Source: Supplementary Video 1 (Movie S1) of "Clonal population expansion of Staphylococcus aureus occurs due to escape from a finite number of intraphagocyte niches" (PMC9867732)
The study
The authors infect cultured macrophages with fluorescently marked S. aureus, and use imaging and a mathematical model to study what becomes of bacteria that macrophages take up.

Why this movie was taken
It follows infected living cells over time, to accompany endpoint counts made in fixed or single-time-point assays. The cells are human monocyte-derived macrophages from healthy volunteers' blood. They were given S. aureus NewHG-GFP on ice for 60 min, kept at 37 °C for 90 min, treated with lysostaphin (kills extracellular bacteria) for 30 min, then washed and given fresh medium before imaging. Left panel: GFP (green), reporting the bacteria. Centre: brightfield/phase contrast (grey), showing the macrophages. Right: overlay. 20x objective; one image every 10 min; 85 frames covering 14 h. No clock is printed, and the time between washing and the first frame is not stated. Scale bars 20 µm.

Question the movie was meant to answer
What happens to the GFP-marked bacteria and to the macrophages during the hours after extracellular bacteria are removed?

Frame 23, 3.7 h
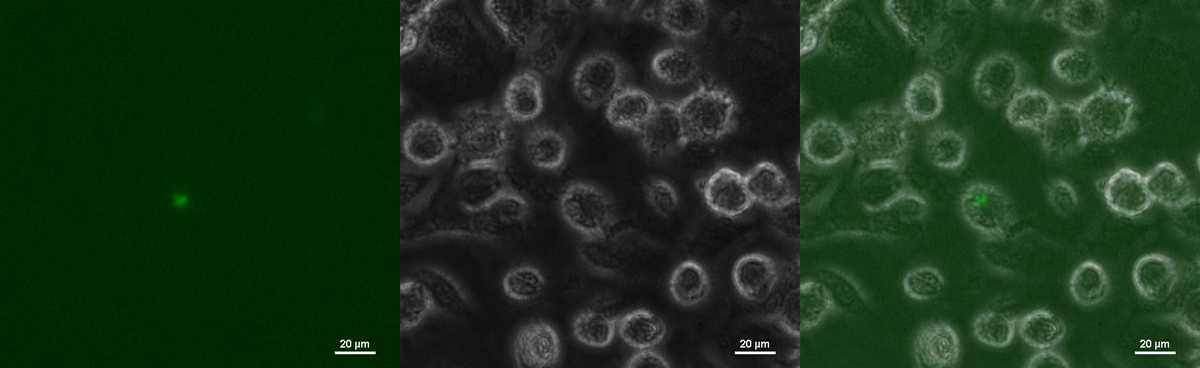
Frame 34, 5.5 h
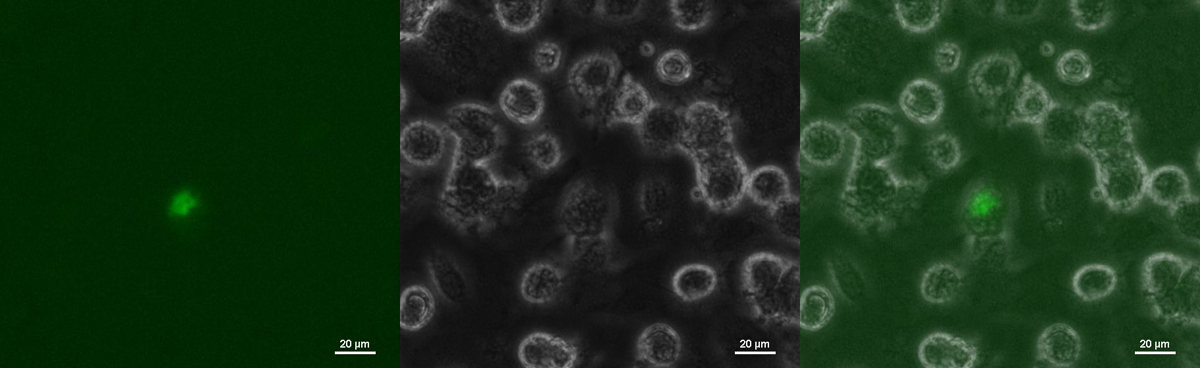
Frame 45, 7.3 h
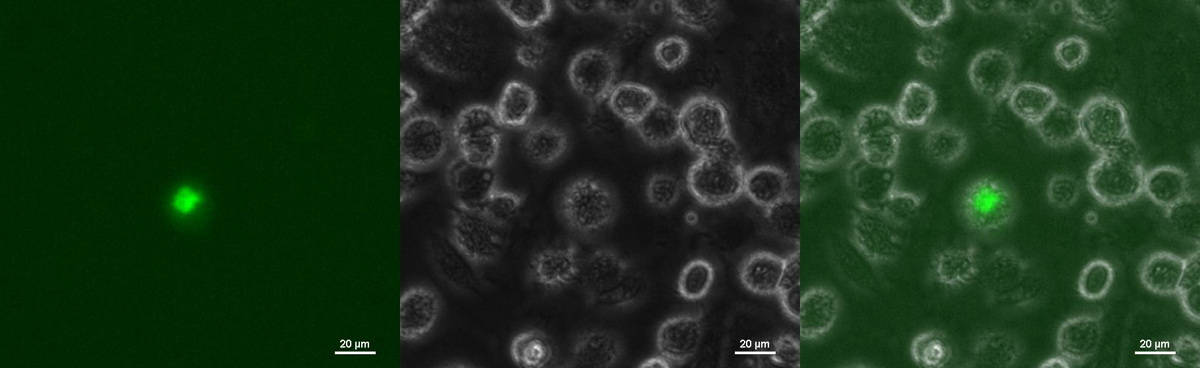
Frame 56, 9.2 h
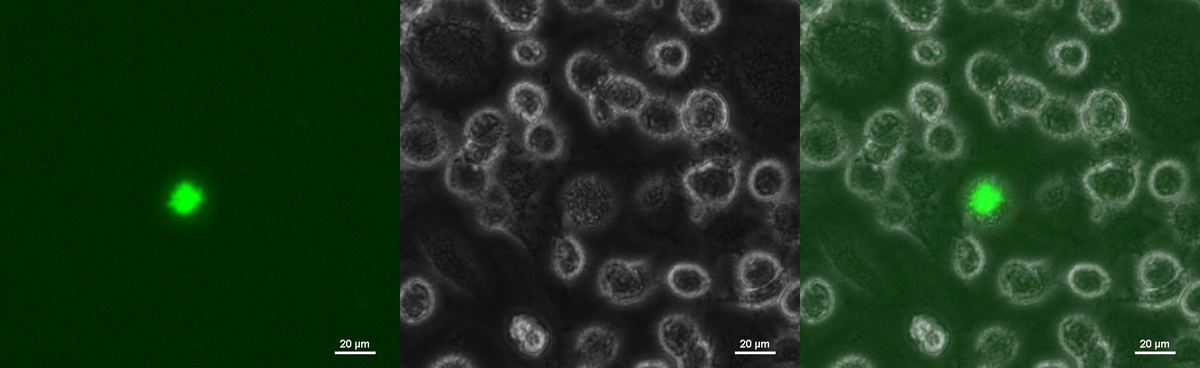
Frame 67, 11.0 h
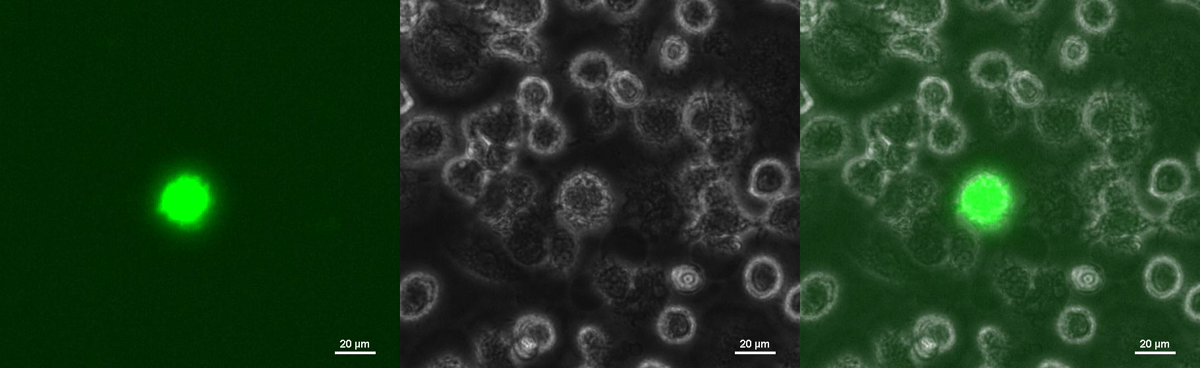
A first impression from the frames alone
Diffuse GFP fills part of the host body for hours before lysis and vanishes in one interval. Seen: from about 5.2–6.0 h a soft, rounded GFP glow extends from one side of the clump over the rest of the host. It is clearest at 7.2–8.0 h, still present at 8.7 h and gone by 8.8–9.2 h, when the host loses its phase rim, although the clump itself is as bright or brighter. Glare or out-of-focus light from the clump should be fairly symmetric and should rise with clump brightness, so a one-sided glow that disappears is not easily explained that way. Inference: it may be soluble GFP from broken cocci that reached the host cytosol. In that case some bacteria were being lysed during net growth, the vacuole was leaking hours before the plasma membrane failed, and loss of the glow timed the rupture. Alternatives are light scattered by the thick rounded host, host autofluorescence, or an out-of-focus layer of bacteria.

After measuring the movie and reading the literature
Bacterial green glow fills one macrophage before bursting
In the one human macrophage filmed with a growing clump of green Staphylococcus aureus, a faint green glow spread through the rest of the cell about four hours before it appeared to burst and was mostly lost as the cell's bright outline faded, which may mean that bacterial contents had leaked into the host.

What cannot be tested comes first. The movie has no host dye, vacuole marker, death dye or z-stack, and only one macrophage with a growing clump (1 of 1). Lysis of cocci, leakage from a vacuole and cytosol as the compartment are inferences; the glow and its timing are seen.

The S. aureus clump sits at one side of its host. Up to frame 27 (4.3 h) the host side is no greener than the opposite side. By frame 29 a shoulder of green reaches toward the host's phase outline while the opposite side is at background. This is the largest two-frame rise between frames 10 and 48 (4.53; next independent step 2.99; SD 1.24). The host flattens at the same time, and with a fixed clump-edge threshold the asymmetry is absent at frame 31, so the onset is less secure than the later glow, which reaches 19.5 against 7.0 grey levels at frame 47.

Between frames 53 and 54 (8.7-8.8 h) the host's phase rim falls from 72 to 46 and the excess from 7.7 to 2.9. No other step is near it (SD 0.98, largest 2.75), the clump stays, and far-field contrast is steady. The loss lies as a crescent within the old host outline. Part of the decline, 12.1 to 7.7, came in the two frames before.

Glare fails because the clump's halo is nearly symmetric after rim loss. Bystander autofluorescence is at least forty times too weak until frame 73. Scatter by the host is the main rival. For it: glow tracks clump brightness at frames 37-48, and cells beside the huge clump are greener than empty ground at frames 82-85. Against it: the ratio is near zero before onset, and cells near the clump show no consistent excess at frames 58-78 although the clump is up to ten times larger. Freely diffusing GFP inside the host fits best, at about 65%; cytosol is about 45%, since a very large vacuole remains possible.

The paper's text, legends and figures report mass growth and macrophage lysis only, and its scheme keeps bacteria in one phagolysosome. The nearest paper opened, PMC2169301, shows vacuole breakdown and lysis in human macrophages at about day 4, by electron microscopy. Others report phagosome confinement in macrophages, which speaks against an early leak as a rule. What is left as new is the live timing in one cell. A repeat with a cytosolic dye, a vacuole-damage marker and a death dye would decide it.

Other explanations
(1) Clump light scattered by the thick host, about 17%. FOR: proportionality at f37-48; loss of refractive contrast would end scatter at once; late cell excess at f82-85. AGAINST: ratio about 0 at f22-27, then 3.2e-4 at f29 while the host flattens; no cell excess at f58-78. Neighbours do not enclose the clump as the host does, so the test is imperfect.
(2) Out-of-focus cocci on one side, about 10%. FOR: would look smooth; no z-stack. AGAINST: would have to match the host outline and go in about 10 min with the clump unmoved.
(3) Host autofluorescence, about 4%. AGAINST: bystanders exceed empty field by at most 0.2-0.3 grey levels until f73, glow excess up to 12.5. The bystander excess at f79-85 (0.5 to 2.5) is partly distance from the large clump but remains after distance matching at f82-85, and is unexplained.
(4) GFP in one spacious vacuole filling the host, about 20%, inside the 65%. FOR: large dextran-positive phagosomes holding replicating S. aureus are reported (PMC6050959). AGAINST: contours follow the host outline.
(5) Drift, focus, display or frame artefact, about 4%. AGAINST: stable background, differing frames, steady far-field contrast.

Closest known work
Nearest: PMC2169301 (passages opened): S. aureus Newman in human monocyte-derived macrophages stays in vacuoles for days; at day 4 many vacuole membranes are partly or totally degraded, then cells lyse. Same: vacuole failure and cell lysis, same host cell type. Differs: electron microscopy and population assays, days not hours, no GFP leak. Left as new: live timing in one cell of a host-filling glow about 4 h before rim loss.
PMC9519016 (passages opened): bacteriolysis of S. aureus in mouse macrophages linked to AIM2-dependent necroptosis; population assays.
PMC12333996 (passages opened): primary human macrophages, bacteria in intact phagosomes at 10 h; speaks against an early leak as the rule.
PMC8443034 (passages opened): escape reporter in epithelial cells; says S. aureus resides only in phagosomes in phagocytes (against cytosol); warns that internalised antibiotic can affect intracellular bacteria.
PMC6050959 (passages opened): replication in LAMP-1 or dextran-positive phagolysosomes (against cytosol).
PMC8478205 (passages opened): same laboratory's earlier MDM time-lapse; no diffuse glow in passages read; figures not viewable.
PMC5097160 and PMC6299164, passages opened: no leaked GFP found.

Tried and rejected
Rejected: symmetric glare; bystander autofluorescence as the main source; focus jump at f53-54. Scatter: added a distance-matched cell-versus-empty test close to the clump: negative at f58-78, positive at f82-85, so weakened but not rejected. Leaked-fraction estimate dropped: -0.21 at f31 and 0.04-0.09 later. Fixed-threshold edges were unstable at f24-33; half-peak edges used for onset, and the two disagree at f31. Clump loosening at onset (peak 95 to 92, area 170 to 382 px, f27-32) not used: the host flattens then. Total GFP dip at f53-54 (228205 to 212707) not used: other dips occur and the core is saturated. A second faint cell at upper right (about 5-6 levels) could not be interpreted.

